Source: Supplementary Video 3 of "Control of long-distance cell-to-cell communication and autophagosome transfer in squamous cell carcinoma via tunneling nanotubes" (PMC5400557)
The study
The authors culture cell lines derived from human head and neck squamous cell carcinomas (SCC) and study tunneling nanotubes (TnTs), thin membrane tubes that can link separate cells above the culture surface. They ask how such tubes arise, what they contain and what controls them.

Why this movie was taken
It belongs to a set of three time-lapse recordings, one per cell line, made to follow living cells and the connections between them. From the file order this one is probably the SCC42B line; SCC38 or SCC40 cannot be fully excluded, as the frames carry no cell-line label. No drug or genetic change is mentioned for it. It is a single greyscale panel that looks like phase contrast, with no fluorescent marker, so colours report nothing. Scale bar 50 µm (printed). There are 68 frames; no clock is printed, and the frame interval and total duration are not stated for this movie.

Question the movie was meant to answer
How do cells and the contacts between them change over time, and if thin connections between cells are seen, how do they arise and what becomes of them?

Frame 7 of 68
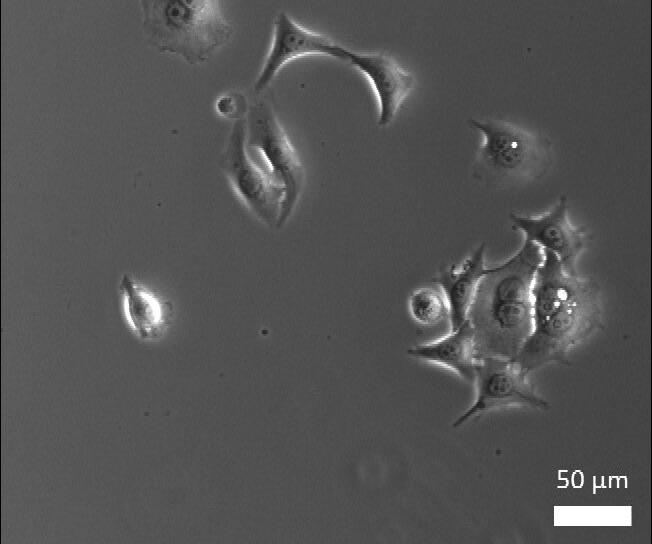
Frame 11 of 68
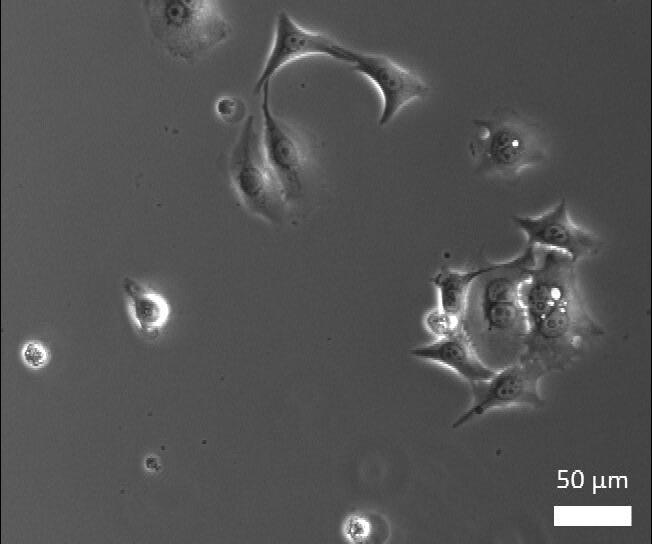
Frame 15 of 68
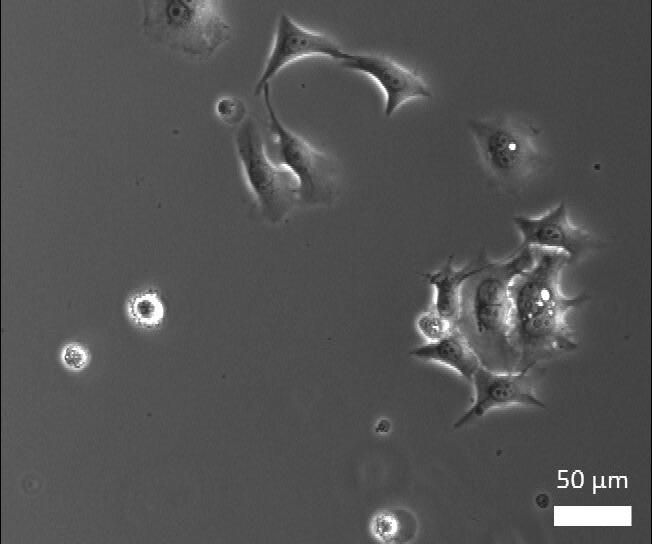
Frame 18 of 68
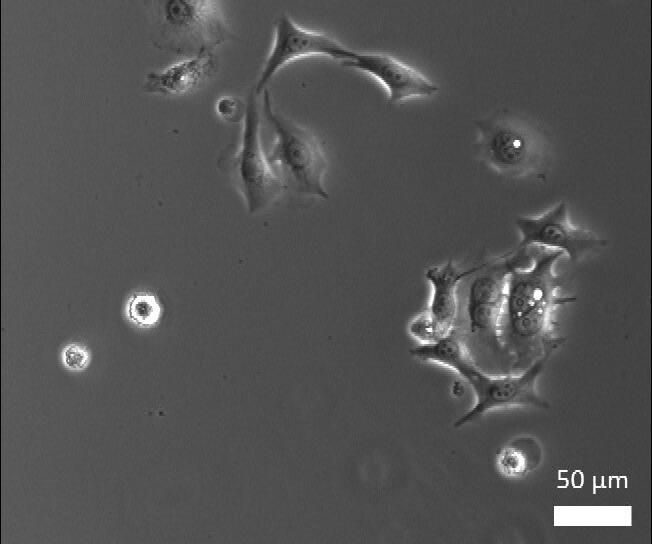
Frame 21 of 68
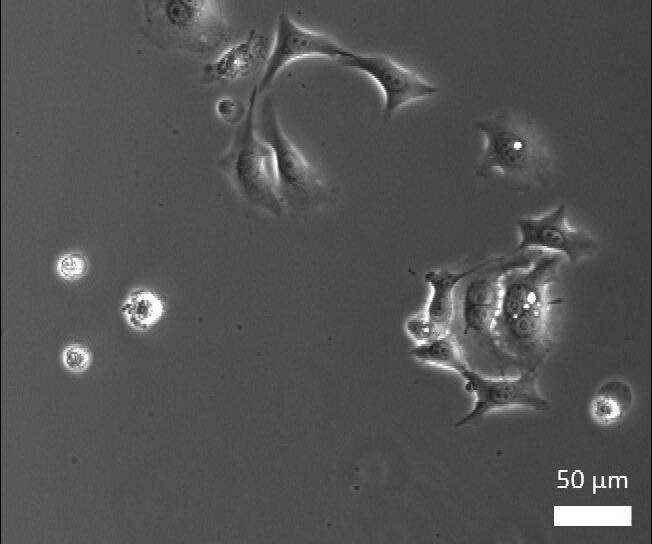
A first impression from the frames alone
A docked floating cell is followed by three-cell movement that draws out both island strands. Seen: a round cell lands against the island at frame 7 and wedges between the upper-left and lower-left cells by frame 8. The upper-left cell's nucleus shifts roughly 10 µm toward it by about frame 12. The three bodies then compact and move away from the island centre together, with the newcomer at the outermost apex. The upper-left nucleus shifts by about 40 µm or more overall; the lower-left nucleus moves mostly after frame 38. The strand to the top cell lengthens first, then the arm to the bottom cell thins into a strand, and the island becomes triangular. The notes treat the two strands and the docking as separate. Inference: the newcomer may be a new adhesive partner that changes the force balance, so cell dislodgement here would be collective and triggered by arrival of a third cell. The order fits this, but one case cannot show cause.

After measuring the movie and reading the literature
Landing cell did not start the edge moving
In one cancer-cell island, a floating cell lands at an edge that later draws out two thin strands, but the nearest upper edge cell was already moving the same general way before the landing, so the landing did not start it.

What is missing comes first. There is one island and one docking, no force measurement, no bead or fixed-cell control, so cause cannot be settled here.

The sequence the first reader saw is real. A round cell is beside the left edge at frame 7 and lies in the notch between an upper-left and a lower-left cell by frame 8. The three later form a compact apex and two strands lengthen, the upper first. The stage is stable.

The trigger reading fails its own test in the nearest cell. The upper-left nucleus moved 5.5 µm in frames 3-7, above anything in its resting phase (2.5 µm at most), with a fitted onset of frame 3.5-4 in 6 of 6 tracks; the central binucleate cell starts at 4.5-5.5 in 6 of 6. The upper-left speed before and after landing is 1.37 and 1.59 µm per frame, and the change at landing ranks 9 of 60 frames.

Some measurements go the other way. The vacuolated right cell starts at frame 7-7.5 in 4 of 4 tracks. The lower-left cell was moving down, not left, before landing. The two edge nuclei stay 40 µm apart until frame 7 and then close to 19 µm; that change is the 5th strongest of 60 frames. A bridging role for the newcomer is therefore open, though it shows no lead over the upper-left cell and trails the lower-left one in a weak lag test.

The picture of an apex leaving the centre is wrong until frame 24: upper-left to binucleate distance falls from 36.5 to 25.9 µm because the interior moves left faster than the edge. Afterwards the upper-left cell (frames 24-38) and then the lower-left cell (frames 38-48) outrun the interior by 10.6 and 8.0 µm, so the lower strand comes mainly from the lower-left cell's own departure. Nothing shows who pushes or pulls.

Neither of two other movies repeats the docking; SCC40 draws strands without it, and SCC38 has one loose resemblance with a crawling cell. Thin arms also exist in the upper-left group before any round cell reaches it.

The paper reports strand formation by dislodgement, and Supplementary Figure 3 shows this island's upper strand, starting after docking and leaving the docked cell unmarked. If its time labels hold, the upper-left cell moves at about 21 µm/h, the ordinary SCC42B rate. Searches found no docking-triggered strand. What remains is an ordinary dislodgement with a probable passenger.

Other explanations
1. Docking triggered the motion (about 5%). For: VAC onset f7-7.5 in 4 of 4 tracks; UL-LL convergence begins after f7. Against: UL onset f3.5-4 and BI 4.5-5.5, each 6 of 6; UL speed change at docking only 9th of 60. N=1.
2. Newcomer did not start the motion but bridged UL and LL and later helped pull the apex (about 18%). For: UL-LL 40 to 19 µm, outermost position, UL and LL outrun BI after f24. Against: lead-lag in frames 12-48 gives no docked-cell lead over UL (peak 0.29 at zero lag and equally at -6), and LL leads it if anything (0.56 at lag -2); these correlations are weak and the docked track is rough.
3. Drift, focus or tracker error (about 2%): checks.

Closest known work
Nearest: PMC5400557, the source (opened): same island, same upper strand, dislodgement mechanism; differs only in not mentioning the docked cell, lower strand or early interior movement. What is left as new: a description of one docking, with no demonstrated effect. PMC13237313 (opened at passages): review with dislodgement as one of two TNT formation modes; no third-cell trigger in those passages. PMC6110746 (opened at passages): activity behind the margin precedes leader emergence in MDCK sheets; there followers pull, with forces measured and no strands. PMC8124513 (opened at passages): floating cancer cells are viable and reattach; no effect on neighbours in those passages. PMC7828401 (search result only, not opened): macrophages induce TNTs by signalling.

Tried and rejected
Docking as onset: rejected for UL and BI, not for VAC. Escape from the island centre from frame 7: rejected. My own first reading that an island-wide shift explains both strands: narrowed, because UL (f24-38) and LL (f38-48) outrun BI. Docked cell leading the motion: no lead found, weak test. Drift: rejected with a fixed template after the updating template slid. One UL seed that slid onto the cell body was left out of the consensus; its onset still is 3.5. Docking control on the upper-left pair, f24-25: no clear velocity change, rough tracks, different geometry, so weak. s005-s007 not opened: organelle and particle movies by their legends.

